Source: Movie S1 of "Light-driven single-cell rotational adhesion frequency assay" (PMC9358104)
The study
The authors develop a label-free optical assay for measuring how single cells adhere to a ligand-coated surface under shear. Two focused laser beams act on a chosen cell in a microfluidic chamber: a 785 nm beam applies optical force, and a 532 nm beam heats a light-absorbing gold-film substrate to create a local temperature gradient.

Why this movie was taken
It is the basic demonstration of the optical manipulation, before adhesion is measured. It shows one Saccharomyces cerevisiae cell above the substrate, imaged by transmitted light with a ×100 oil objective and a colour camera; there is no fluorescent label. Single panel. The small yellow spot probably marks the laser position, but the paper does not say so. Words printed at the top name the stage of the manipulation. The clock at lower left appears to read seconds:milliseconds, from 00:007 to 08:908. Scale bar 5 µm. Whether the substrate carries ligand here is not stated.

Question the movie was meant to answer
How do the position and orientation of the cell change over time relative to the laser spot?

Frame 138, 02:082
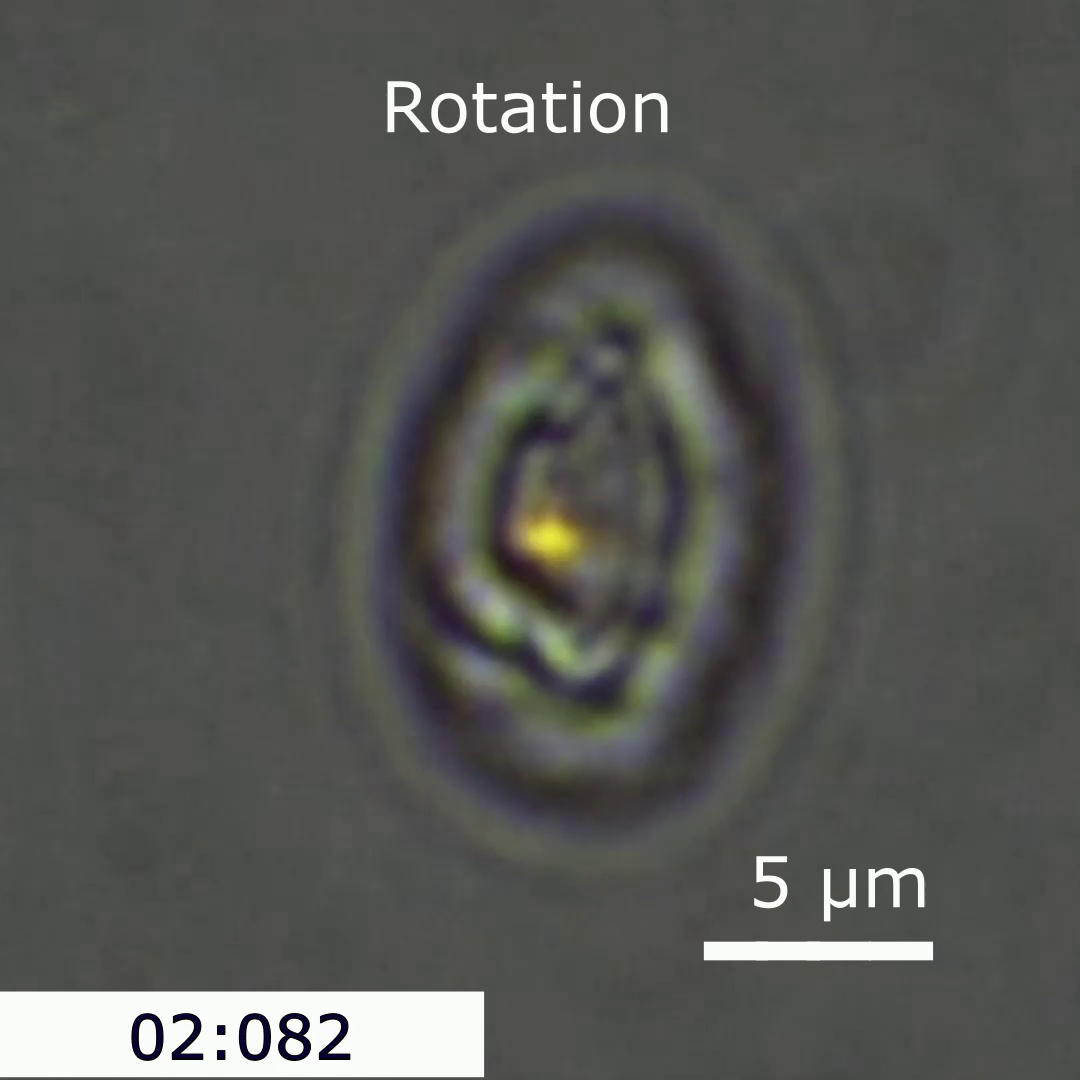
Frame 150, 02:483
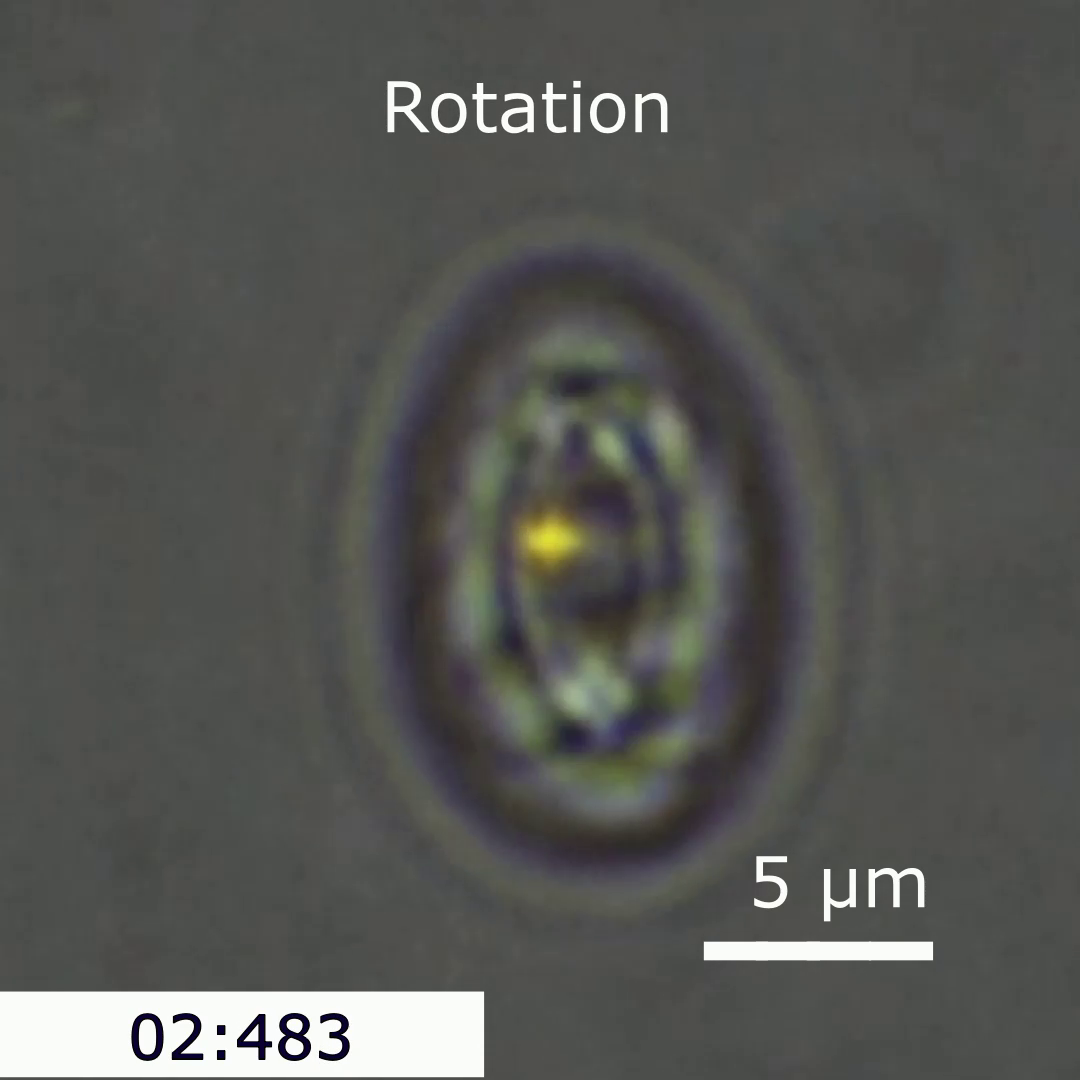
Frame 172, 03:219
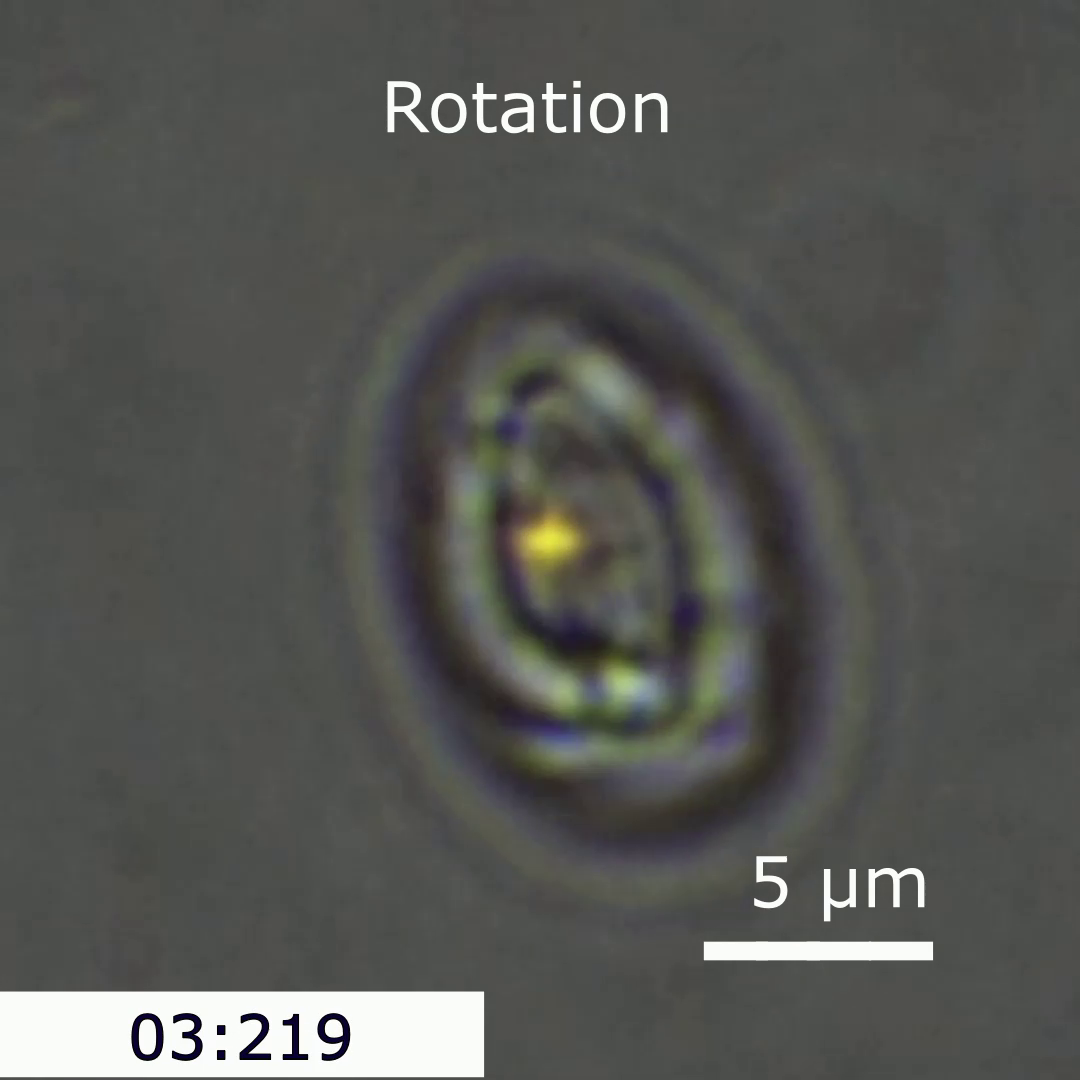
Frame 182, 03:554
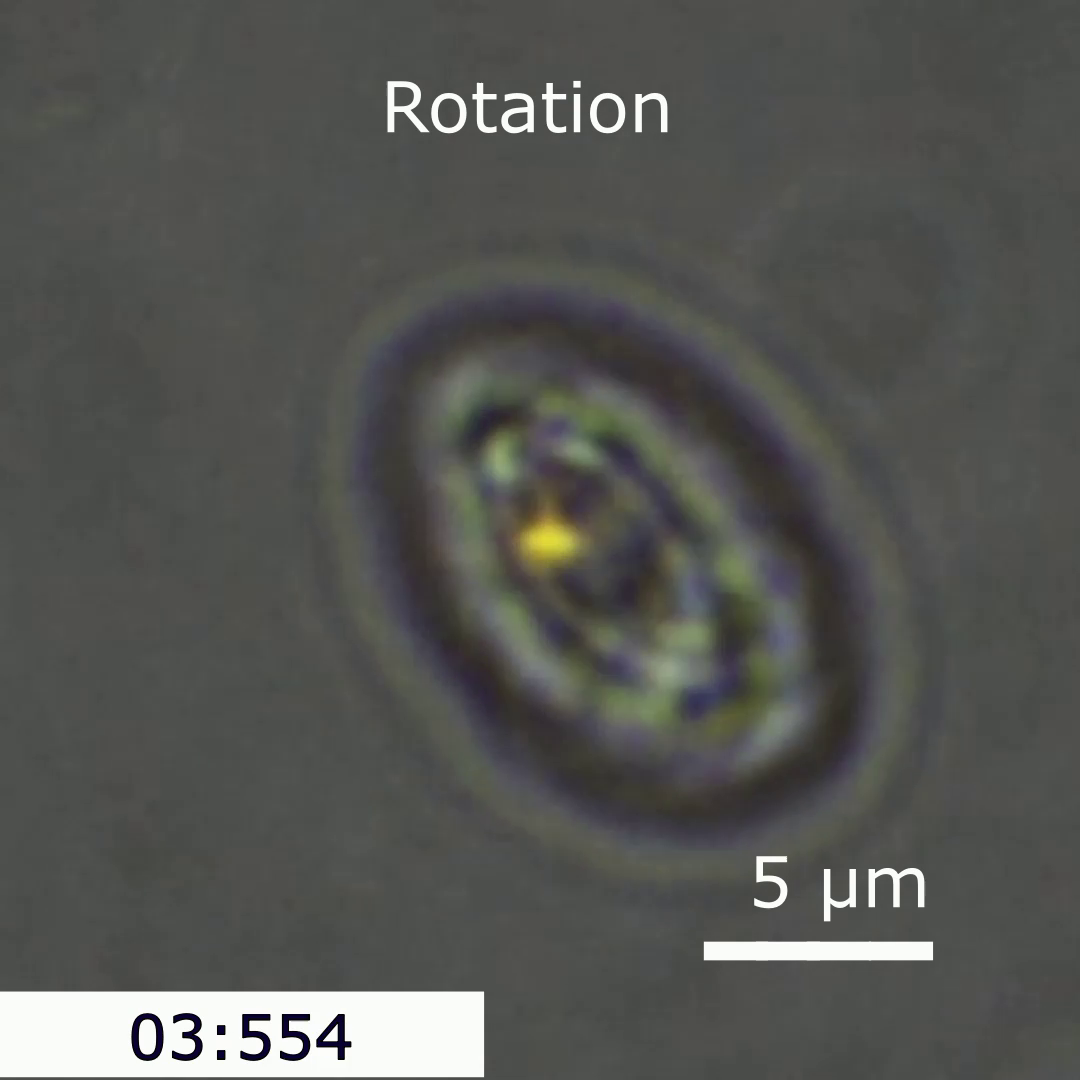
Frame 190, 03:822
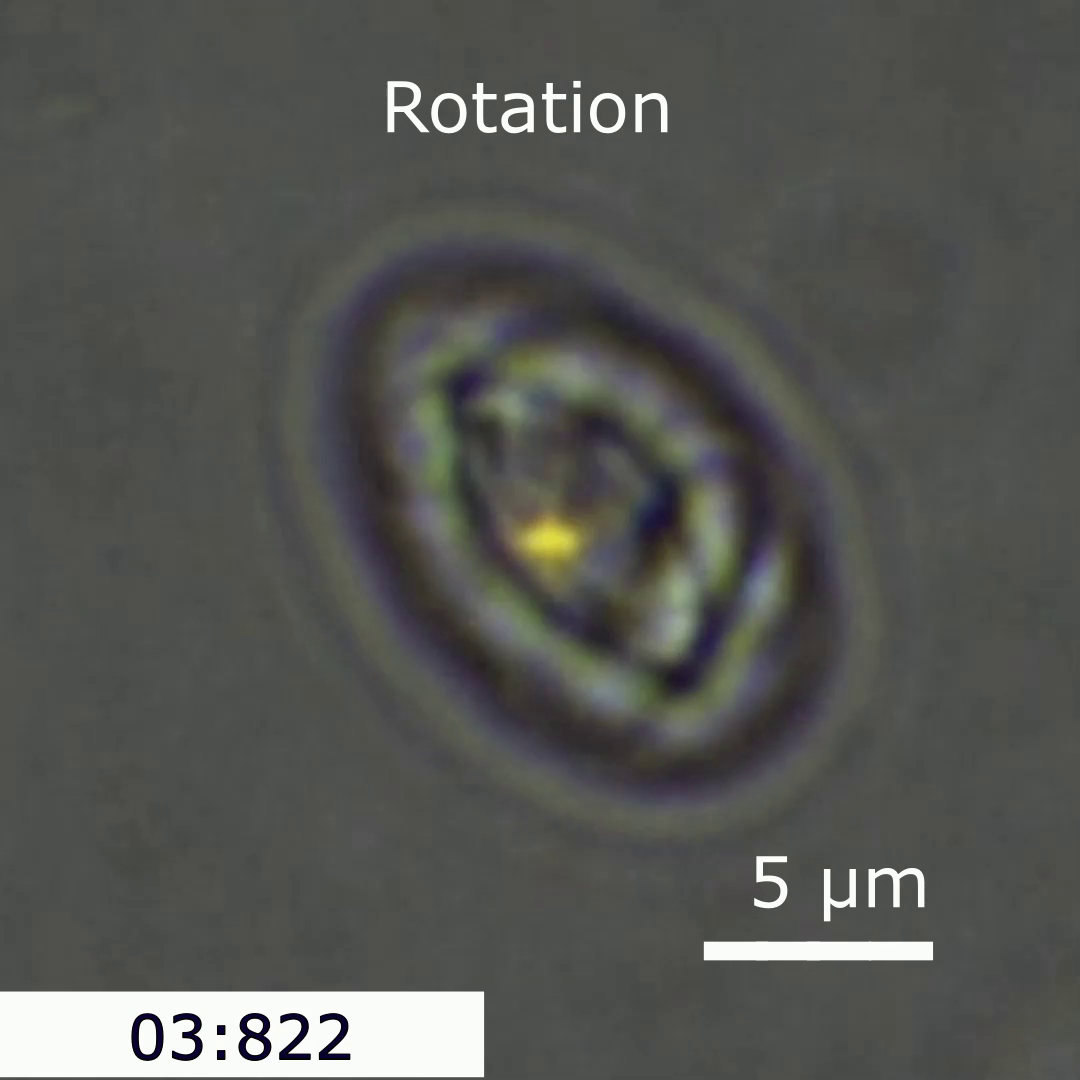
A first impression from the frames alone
The sideways offset stays on the same flank and turns with the cell, suggesting a self-maintained off-centre rolling state. The cell never centres. The marker stays about 0.8 µm to one side of the long axis, and always on the same flank. When the axis reorients, the direction of the offset reorients with it and stays nearly perpendicular to the axis. The roll sense never reverses: features on the imaged face always pass from the far flank to the marker-side flank. An off-centre heat source would exert a one-sided drag that rolls the cell, and a rolling body near a wall is pushed sideways. The inference is that trap stiffness balances this push, so the side from which the cell arrived may fix the roll sense. The offset could then serve as a force gauge.

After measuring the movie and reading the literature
Rolling yeast keeps one flank toward the laser
In four of four recordings measured, a yeast cell held and rolled by laser heating sat beside the laser spot with the spot on the same flank even when the cell swung round; an off-centre trap and a side-dependent spin are already described by the authors, and what maintains the offset was not tested.

The tests that would settle the cause could not be run: no movie varies 532 nm power, captures one cell from opposite sides, or shows the alignment of the beams. What follows is geometry that I measured, and a mechanism that I infer.

The movie shows a budding-yeast cell lying on its side above a laser-heated film and rolling about its long axis. With the laser spot placed in the cell's own frame, the cell centre lies 0.85 ± 0.05 µm from the spot across the long axis in 102 of 102 frames, always on one flank, while the axis turns by about 65°. Along the axis it slides by ± 0.47 µm, so the offset is perpendicular only on average. It rolls about once per 1.07 s with no reversal visible. The first reader's direction of feature travel is wrong: both faces are visible, features cross both ways, and net drift is from the spot's flank outward.

The flank is kept in three of three other movies measured, and S3 lies on the opposite chamber side. That excludes fixed beam misalignment as the whole cause, although a chamber-fixed offset fits slightly better late in the main movie, where the axis hardly turns. Both of two cells seen arriving keep their arrival flank. Net roll direction relative to the flank agrees in S3 and S4 and is undecided in S6.

The rolling-push idea is not supported, but not refuted. The offset does not collapse when rolling stops: S6 is unchanged (0.39 versus 0.40 µm), and in S3 it is larger in three of four stops (mean 0.90 versus 0.75). Adhesion may pin those cells.

The simpler account is the authors': heating repels, flow and the 785 nm beam attract, the balance point lies beside the spot, and one-sided flow spins the cell, anticlockwise when it sits at the left (Fig. 2d). That a long cell lies tangentially is my inference. The text's 'over 2 µm' disagrees with about 1 µm here, and the scale bars are suspect: 13 x 9 µm for this cell, 7 x 4 µm in S6. I read only the captions of Figs S2 and S3.

Nearest later work rolls yeast about its major axis with a spot beside the minor axis (PMC13381599); a two-hotspot trap reverses roll sense with side (PMC7615027). What remains new is small: flank-locking with loose along-axis sliding, in four recordings.

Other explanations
1. Misalignment fixed in the chamber as the whole cause: about 0.05. Against: offset direction swings with the axis, which turns by over 100° in S4 and S6, and S3 is opposite to the main movie. For: slightly better fit in main frames 190-342 and the r = -0.52 trend of offset with axis. A small constant part is not excluded.
2. Rolling push balanced by the trap, offset as force gauge (first reader): about 0.15 as main cause. Against: the offset does not collapse when rolling stops; S6 is unchanged (0.39 ± 0.04 rolling, 0.40 ± 0.03 stopped), and S3 kept its flank while the axis went from 27° to -48° in a stretch classed as stopped. Partly for: in S3 it does change, 0.75 ± 0.08 rolling to 0.90 ± 0.10 stopped, larger in 3 of 4 stops (0.90, 0.77, 1.02, 0.93 versus 0.73-0.77). That is outward, and mostly within the rolling range (0.61-1.00), so adhesion at one roll phase could give it. Adhered cells may be pinned, so this is not a clean test.
3. Image effects (spot refracted by the cell, uneven halo, segmentation bias): about 0.1. Marker and outline are steady, but true beam position was not measured independently.

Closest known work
Nearest: PMC9358104 (source, opened): same cell, off-centre trap, side-dependent spin.
PMC13381599 (2026, opened passages): yeast under one Gaussian spot 'positioned near the minor axis' rolls stably about its major axis, laser modelled 0.5 µm to the side; cell shape aligns rotation with the major axis; for spheres, lateral beam position sets torque direction and size. Differs: PEG depletion confinement, operator-set offset.
PMC7615027 (2023, opened passages): roll sense of a trapped particle changes with the side of the line joining two hotspots. Differs: two hotspots, non-cell particle.
PMC9882580 (2023 review, opened passages): reproduces the source result.
Left as new: only the measured flank-locking of the sideways offset with loose along-axis sliding, in 4 recordings, not found in the passages read.

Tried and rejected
Constant chamber offset: slightly better over 190-342, worse over 138-342; rejected as whole cause on S3, S4, S6. First rolling/stopped table used wrong columns for per, par and axis and is discarded; a check replaces it. First segmentation left unfilled rings in some frames; replaced. First directional score was weak at small shifts, so the main movie was repeated with reversed synthetic controls and shuffles; S3, S4, S6 were not repeated. Power dependence, opposite-side capture and beam alignment: not testable here.

